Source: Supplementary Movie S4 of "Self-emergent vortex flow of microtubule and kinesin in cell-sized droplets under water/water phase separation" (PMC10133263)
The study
A cell-free system. The authors vortex-mix dextran, polyethylene glycol (PEG), microtubules, an engineered four-headed kinesin (KIF5B heads on an Eg5 tail, able to cross-link microtubules) and ATP. The two polymers separate into dextran-rich droplets, about 10-100 µm wide, in a PEG-rich continuous phase. The droplets have no membrane and rest on a glass slide. The authors ask how motor proteins and filaments behave in them.

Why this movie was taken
It belongs to a series in which kinesin and microtubule concentrations were varied. Here kinesin is 42 nM, microtubules 3.6 µM (twice the 1.8 µM used in other movies) and ATP 10 mM. Confocal microscopy at room temperature; three panels of the same field: left, microtubules (red, ATTO647N label); middle, kinesin (green, eGFP fusion); right, transmitted light, showing droplet outlines. The printed clock runs from 00:00 to 59:40, apparently min:s, about 20 s per frame. Scale bar 50 µm.

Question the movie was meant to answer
At this microtubule concentration, how are microtubules and kinesin arranged in the droplets, and what motion, if any, occurs over time?

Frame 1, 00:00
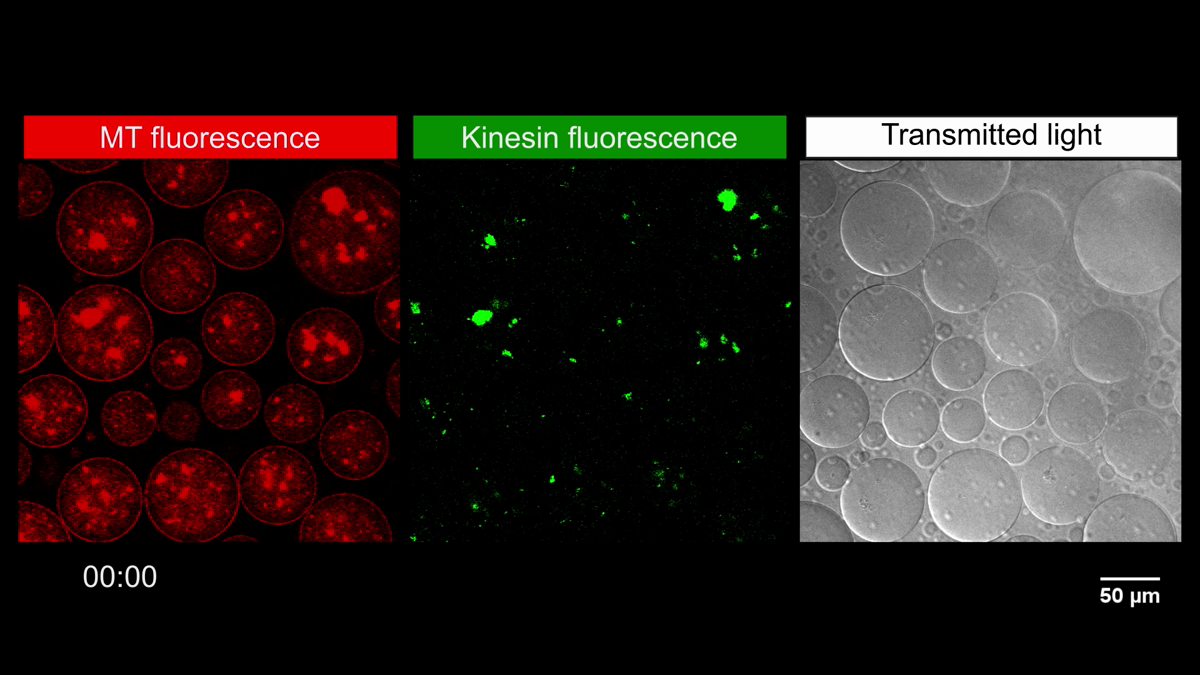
Each dextran-rich droplet acts as a membrane-free compartment that concentrates microtubules: their label fills the droplets, while the PEG-rich phase between them is nearly dark. The engineered kinesin should supply the activity. KIF5B heads hydrolyse ATP and step toward microtubule plus ends, so a four-headed motor can bridge two filaments, sliding antiparallel ones apart or gathering parallel ones by their ends. With ATP at 10 mM, fuel should not be limiting at first. The experiment asks whether sparse motors (42 nM) can organise and move a doubled filament load.

At time zero the filaments are already unevenly arranged. Most droplets hold several dense microtubule clumps in a speckled background, though some hold only the dispersed material. A thin microtubule layer also lines the droplet edges, so some filaments collect at the dextran-PEG interface. Kinesin has no matching rim; nearly all its bright signal lies on microtubule clumps. Every clump larger than about 70 µm² carries some, as expected if motors cross-link them, but the loading per area varies roughly tenfold and about half of the smallest clumps show none above detection. Crowding by the polymers could also bundle filaments without motors. The droplets are round, so surface tension dominates their shape. One frame cannot show whether the clumps are actively moving.

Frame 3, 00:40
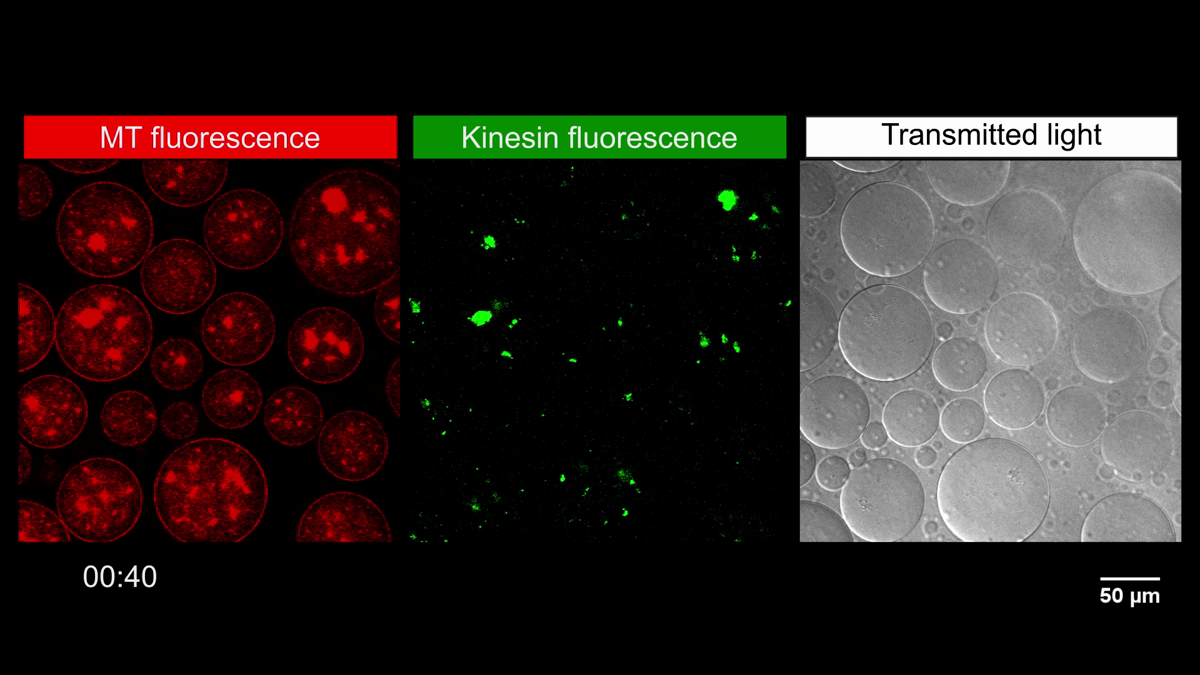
Two neighbouring droplets near the bottom have fused, and surface tension is probably the driver. They share a contact at 00:20, and by 00:40 a single larger, round droplet has replaced them. With no membrane to break, the dextran phases join once the PEG film between them drains, and the droplet rounds up to reduce its interface. The microtubule rim now runs around the new outline with none left across the old contact, so the interfacial filament layer did not prevent fusion and could rearrange within 20 s.

The microtubule cargo has not mixed evenly. Clumps from the left parent keep much of their arrangement, while those from the right are carried inward and gathered into an elongated mass, with their kinesin patches now more distinct. Fusion flow probably pushed them together, though some may have come into focus. Elsewhere, clumps and kinesin patches barely move, so motor-driven motion is not evident over 40 s.

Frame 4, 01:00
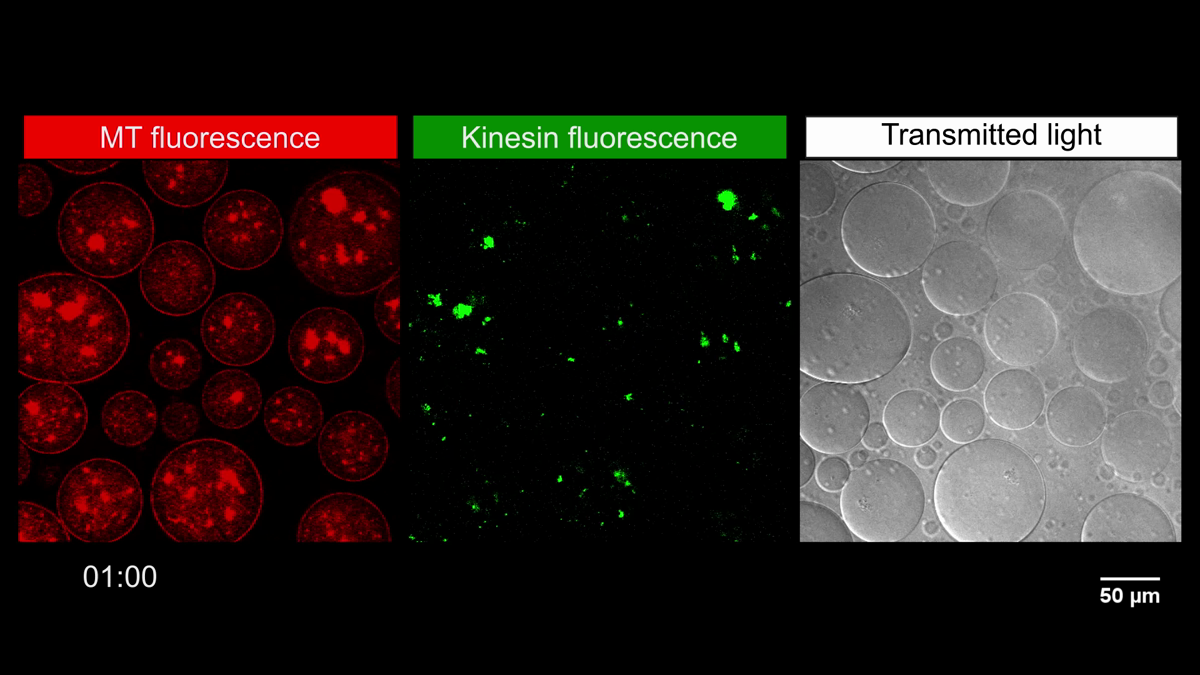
A second pair of droplets has fused, this time at the left edge of the field. They were touching at 00:40. By 01:00 they share one continuous microtubule rim with none left across the old contact, as in the first fusion. The new droplet is still oval, longer along the line joining its parents, so surface tension is probably still rounding it up.

The merging fluid carried the cargo inward. The right parent's microtubule clumps moved about 17-23 µm toward the old contact, and the other parent's large clump moved about as far the opposite way. The kinesin patches on both made the same shifts, so motors stay attached to, or trapped in, their clumps. The right-hand clumps kept their relative order, drawn somewhat closer along the fusion axis, and the two parents' clumps remain separate. Flow therefore repositions cohesive aggregates without dispersing them.

Clumps in droplets that did not fuse barely moved, so fusion, rather than motor activity, explains the large movements so far.

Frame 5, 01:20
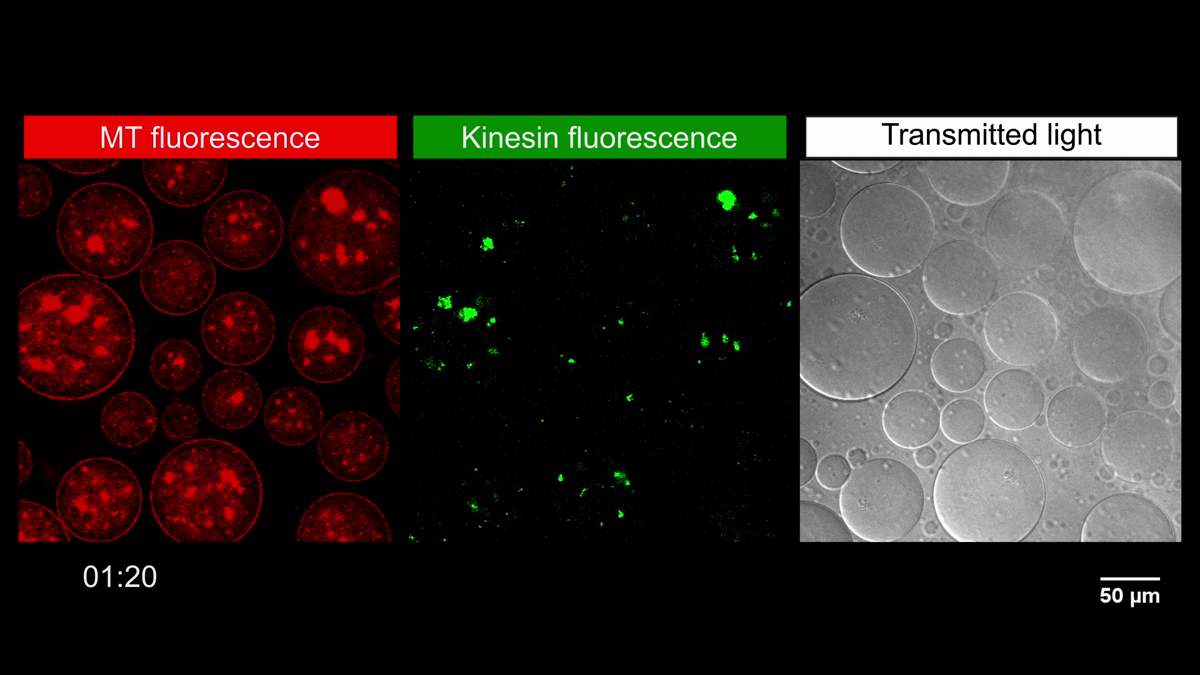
The newly fused droplet at the left edge has now absorbed the smaller droplet it was touching below, the third fusion in 80 s. One larger, nearly round droplet, about 105 µm tall, replaces the pair, with an unbroken microtubule rim and a filament-poor gap where the small droplet lay. The earlier oval shape is gone too, though its own rounding cannot be separated from this merger.

The smaller partner emptied into the larger one. Its big microtubule clump probably became, or joined, the elongated mass now near the old contact, about 35 µm from where it was; a faint kinesin patch shifted by a similar distance. The larger parent's clumps moved only about 5-10 µm, mostly sideways, and kept their order and kinesin. Capillary flow would produce this asymmetry, since the smaller droplet must travel farther.

In unfused droplets, clumps stay nearly in place, so motor-driven transport remains undetected.

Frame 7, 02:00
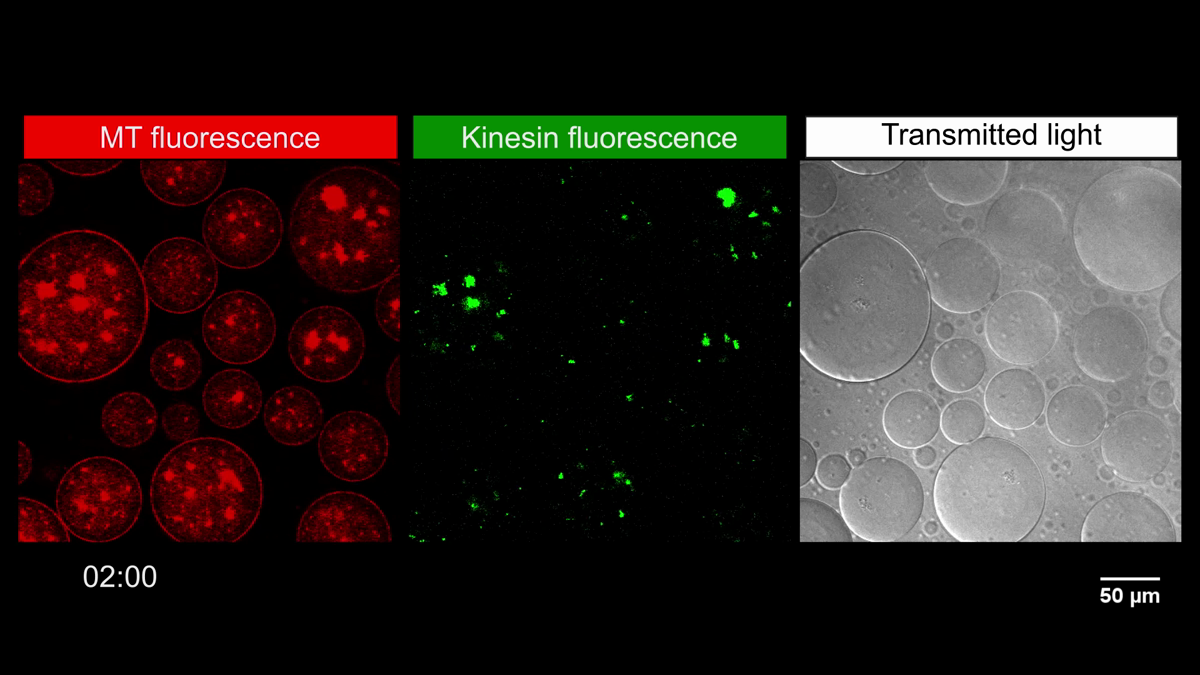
The left-edge droplet grows through a fourth fusion, this time taking in the roughly 80 µm droplet that touched its upper side. The pair are still separate at 01:40. By 02:00 they form one nearly round droplet about 125 µm tall, with a continuous microtubule rim and its lower edge pulled about 15 µm upward.

The absorbed droplet's large microtubule clump most likely travelled about 35 µm inward, because its bright kinesin patch made the same jump and now sits just above the host's central clump. The host's own clumps moved about 8-15 µm toward the incoming material, keeping their kinesin and broad order. The two kinesin-bearing clumps now lie close together but remain distinct. Fusion flow thus brings aggregates near each other; whether motors then link them is still open.

In the unfused droplets, clumps again hold their positions, so coalescence still accounts for the large movements.

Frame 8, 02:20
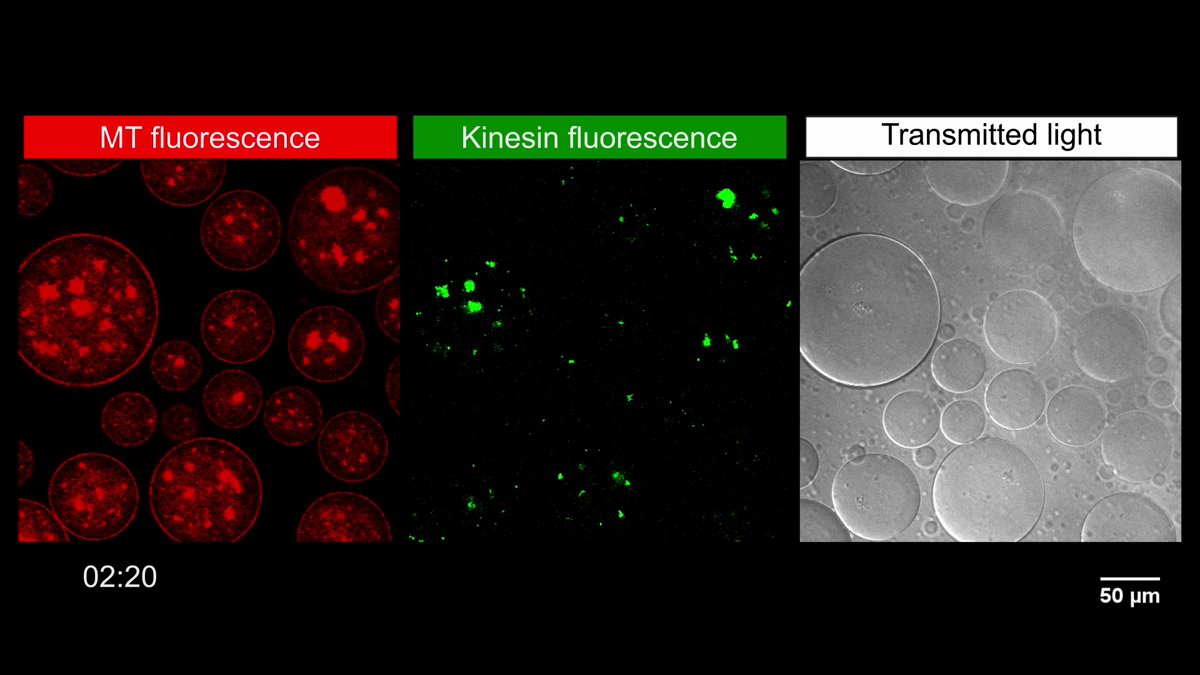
Coalescence continues in two places, again joining droplets without bringing their cargo together. The left-edge droplet has taken in the roughly 63 µm droplet that touched its upper right side. That partner held only dispersed microtubules, so it added mostly dextran and fine filaments. The host is nearly round again, with a continuous microtubule rim about 8 µm farther out on that side.

Inside the host, the two central kinesin-rich clumps moved together by only about 3 µm and kept their spacing, so 20 s of proximity has not visibly drawn them together. Clumps nearer the junction rearranged more, some with kinesin, but their individual paths cannot be followed across 20 s.

The lower-left droplet probably absorbed the small neighbour at its upper left, visible by transmitted light at 02:00 and now gone. It widened from about 70 to 74 µm, and its clumps shifted about 4 µm toward the lost neighbour, as fusion flow predicts. Elsewhere, clumps barely moved, leaving motor-driven transport undetected.

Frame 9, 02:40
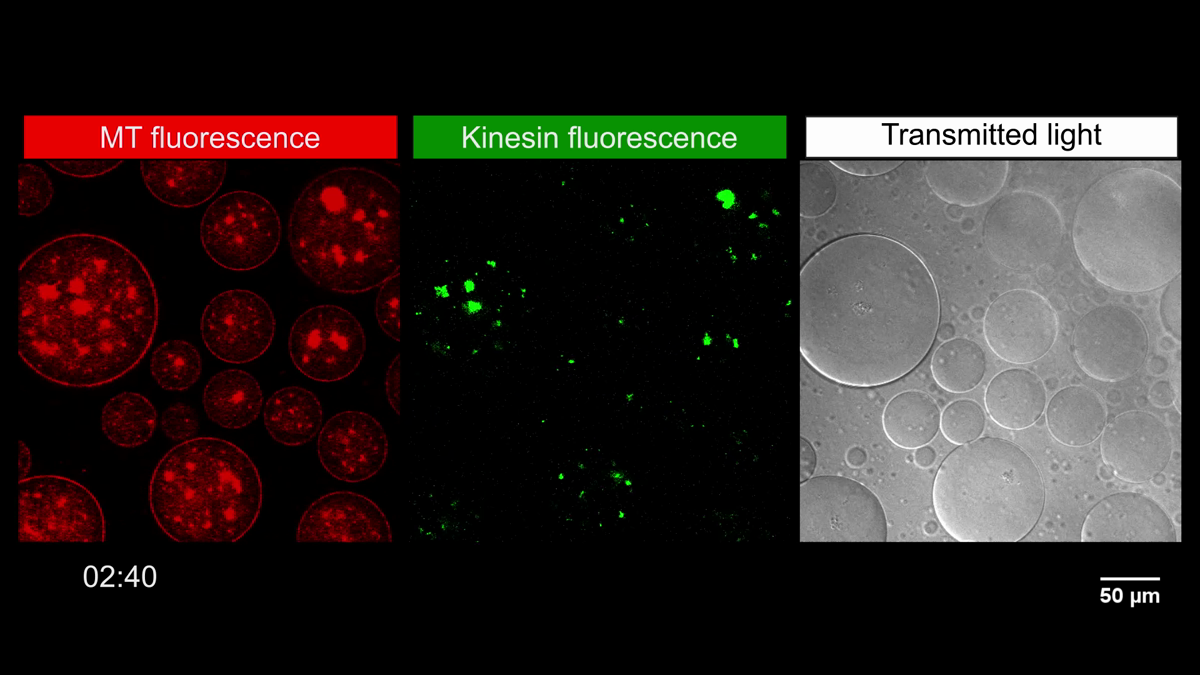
Coalescence continues in the lower-left corner, where the roughly 74 µm droplet has merged with the partner it was touching at the field edge. One larger droplet, only partly in view, replaces both. Its visible microtubule rim is smooth and unbroken, with none left across the old contact. The merged fluid has rounded up toward the corner: the absorbed droplet's right edge withdrew by about 28 µm and its top by about 19 µm, as expected when surface tension pulls two volumes into one.

Here the cargo rearranged too much to trace. The parent's two main clumps have no certain counterparts, and only weaker clumps and faint, scattered kinesin patches are visible. Fusion flow may have broken up loosely bound aggregates, but it may equally have carried them out of the focal plane or the field.

In the unfused middle-right droplet, shifts too small to notice from frame to frame have added up to a local contraction. Since 00:00 the two microtubule lobes of its right-hand aggregate have joined, and their kinesin patches have drawn from about 14 to 9 µm apart, roughly 35 nm per second. No fusion flow acts there, so crosslinking motors are a plausible cause, though depletion forces and vertical movement could contribute. The left-edge droplet's central pair has kept its spacing of about 18 µm.

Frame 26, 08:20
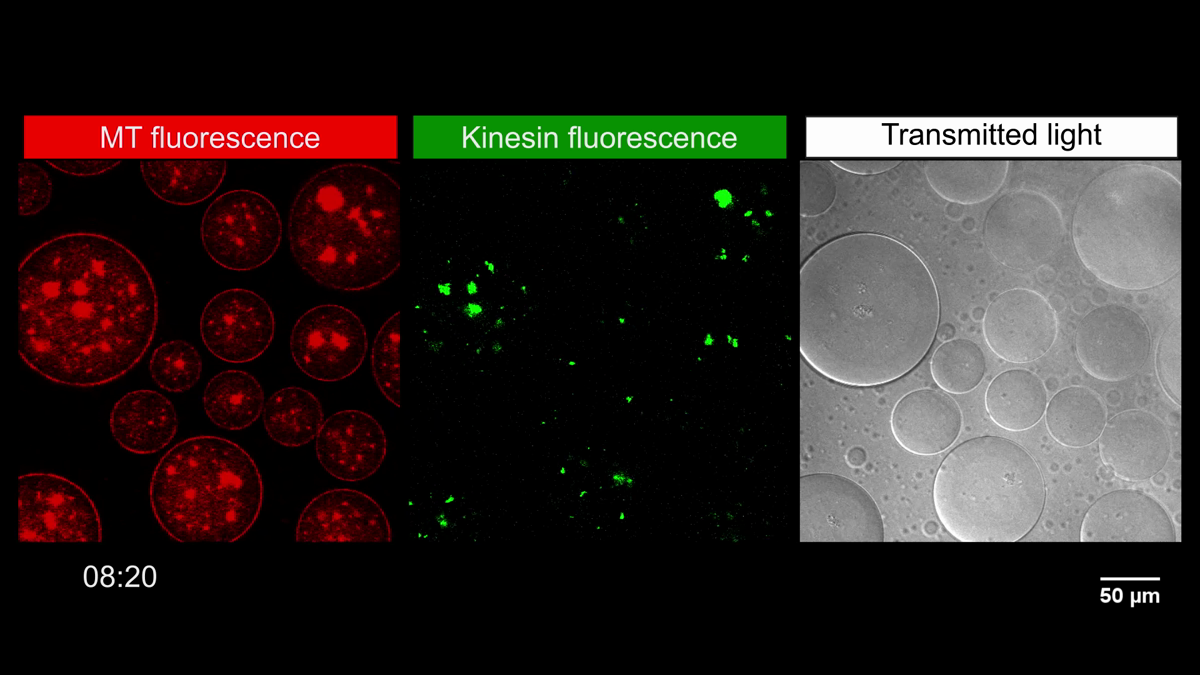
Microtubule clumps in unfused droplets are slowly contracting and joining with near neighbours, a change droplet fusion cannot explain. In the upper-right droplet, three touching fragments of the lower group draw into one compact clump, two clumps nearer the middle join into a rod by about 04:40, and a lower clump slides about 7 µm sideways, roughly 20 nm per second, while the droplet itself moves little. The largest clump there becomes rounder without shrinking. In the middle-right droplet, the two kinesin patches of the right-hand aggregate close from about 9 to 6 µm apart, and low in the left-edge droplet two fragments about 20 µm apart at 05:00 have drawn nearly together. Crosslinking kinesin could pull filaments in this way, but polymer depletion forces or passive adhesion would also do it. The contraction stays local: the left-edge droplet's two central kinesin-rich clumps remain about 18 µm apart and the middle-right pair about 20 µm apart. Larger clumps may lack filament bridges long or strong enough to join them.

Coalescence has slowed but continues. The lower-left corner droplet took in a small edge neighbour by 03:00. Two droplets at the right edge fused by 08:00, and the small, filament-poor droplet with its left neighbour by 08:20, leaving one about 56 µm wide. Kinesin patches in the corner droplet are clearer, so its motors were not lost after the earlier fusion.

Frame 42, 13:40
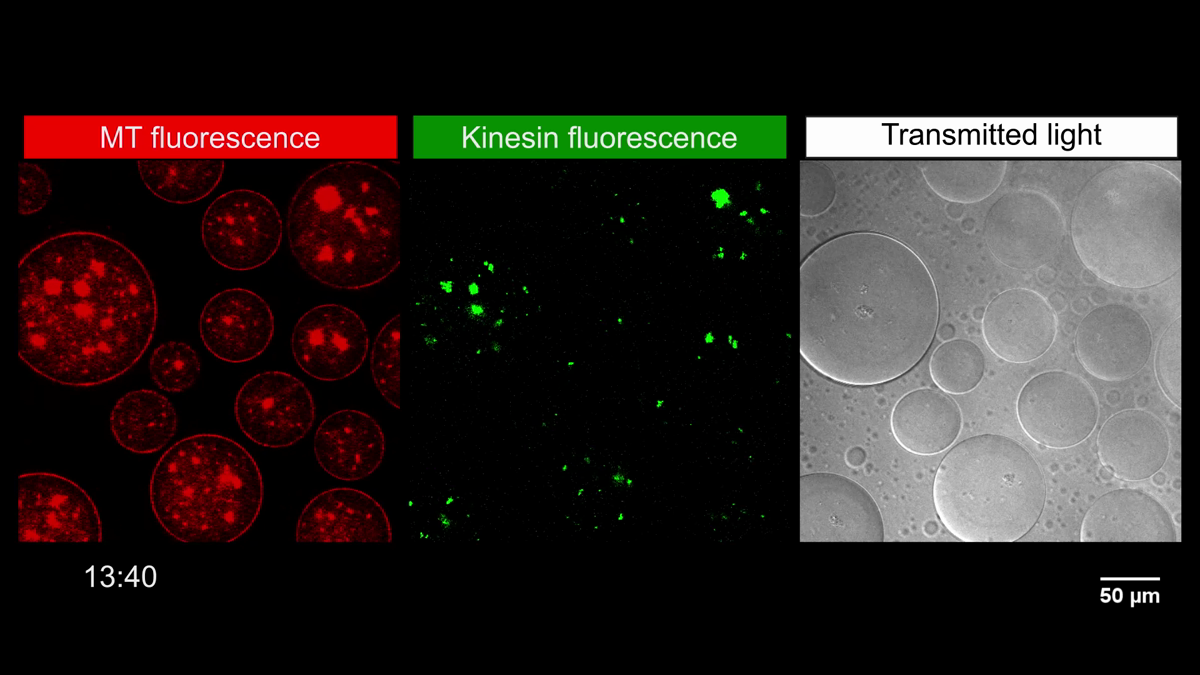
Droplet fusion remains the main mover of microtubules. Between 11:20 and 12:00, two roughly 50 µm droplets touching below the centre of the field become one of about 67 µm, with an unbroken microtubule rim. The left parent's dense clump moves about 26 µm toward the incoming droplet and its kinesin patch moves by the same amount, so the pair stays together while capillary flow carries it. It then stays nearly still to 13:40, so the transport seems to end once the droplet has rounded up. At 12:40 the sliver of a droplet at the top edge, above the left-edge droplet, leaves the field within 20 s, probably pulled away by fusion with a partner out of view.

In unfused droplets the clumps creep by only about 2 µm. The two central kinesin-rich clumps in the large left-edge droplet still sit about 18 µm apart, and the middle-right pair stays about 20 µm apart, although the clumps in that droplet turn together by about 6°. The elongated aggregate low in the large droplet persists. Any motor crosslinking therefore seems to act within aggregates and between near neighbours, without visibly pulling distant ones together.

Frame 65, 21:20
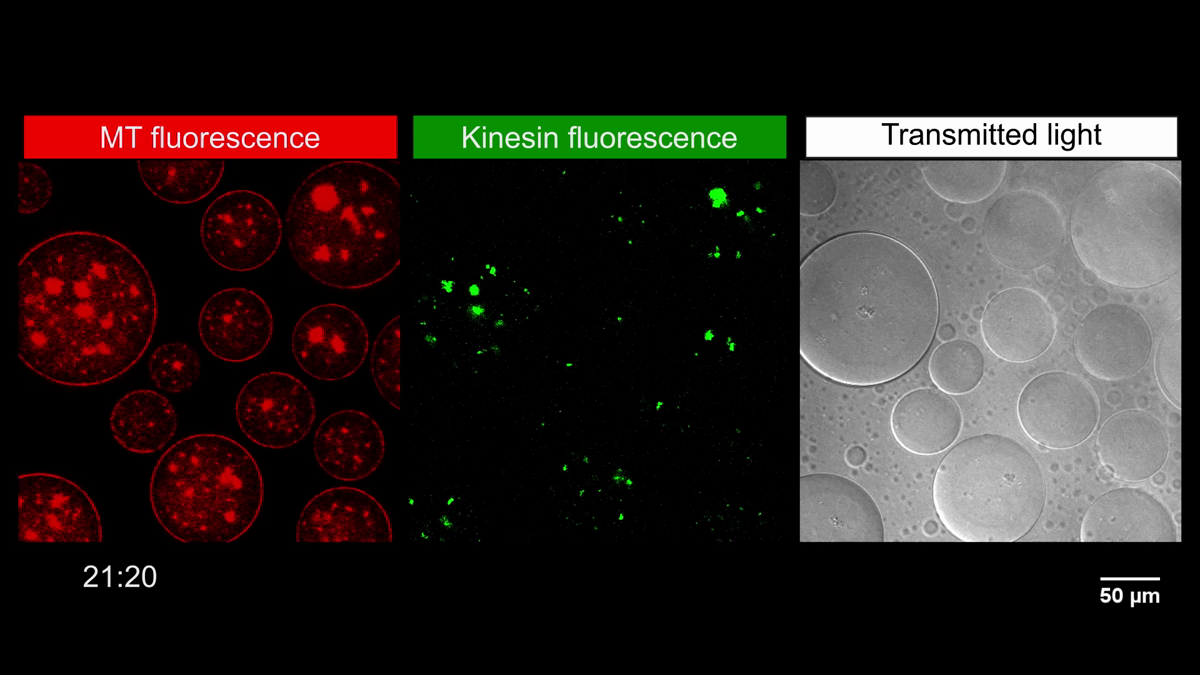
With no fusion of large droplets in this interval, the system slows toward arrest: each droplet keeps its outline and rim, and the large microtubule clumps keep their kinesin. Without capillary flow, little transport remains.

What persists is slow creep. The clumps of the middle-right droplet, with their kinesin patches, turn together by about 10°, and those of two neighbouring droplets by about 5°, while their outlines stay put. The middle-right pair stays 20 µm apart with a gap of about 5 µm between its dense cores, so this is rotation rather than approach. The upper-right droplet's clumps shift sideways by about 2 µm. A weak internal circulation driven by motors could do this, but so could droplets turning slowly on the glass.

Filaments also redistribute. Since 02:40 the dispersed microtubule signal has dropped by about a quarter in the smaller droplets, while their rims have brightened by about 20-30%. Bleaching would dim both, so dispersed filaments are probably collecting at the interface, though focus may contribute.

Single KIF5B motors in other assays step at roughly 0.5-0.8 µm per second, far faster than this creep of a few nanometres per second. Motors here are probably held in dense, crosslinked aggregates, though waning activity is possible.

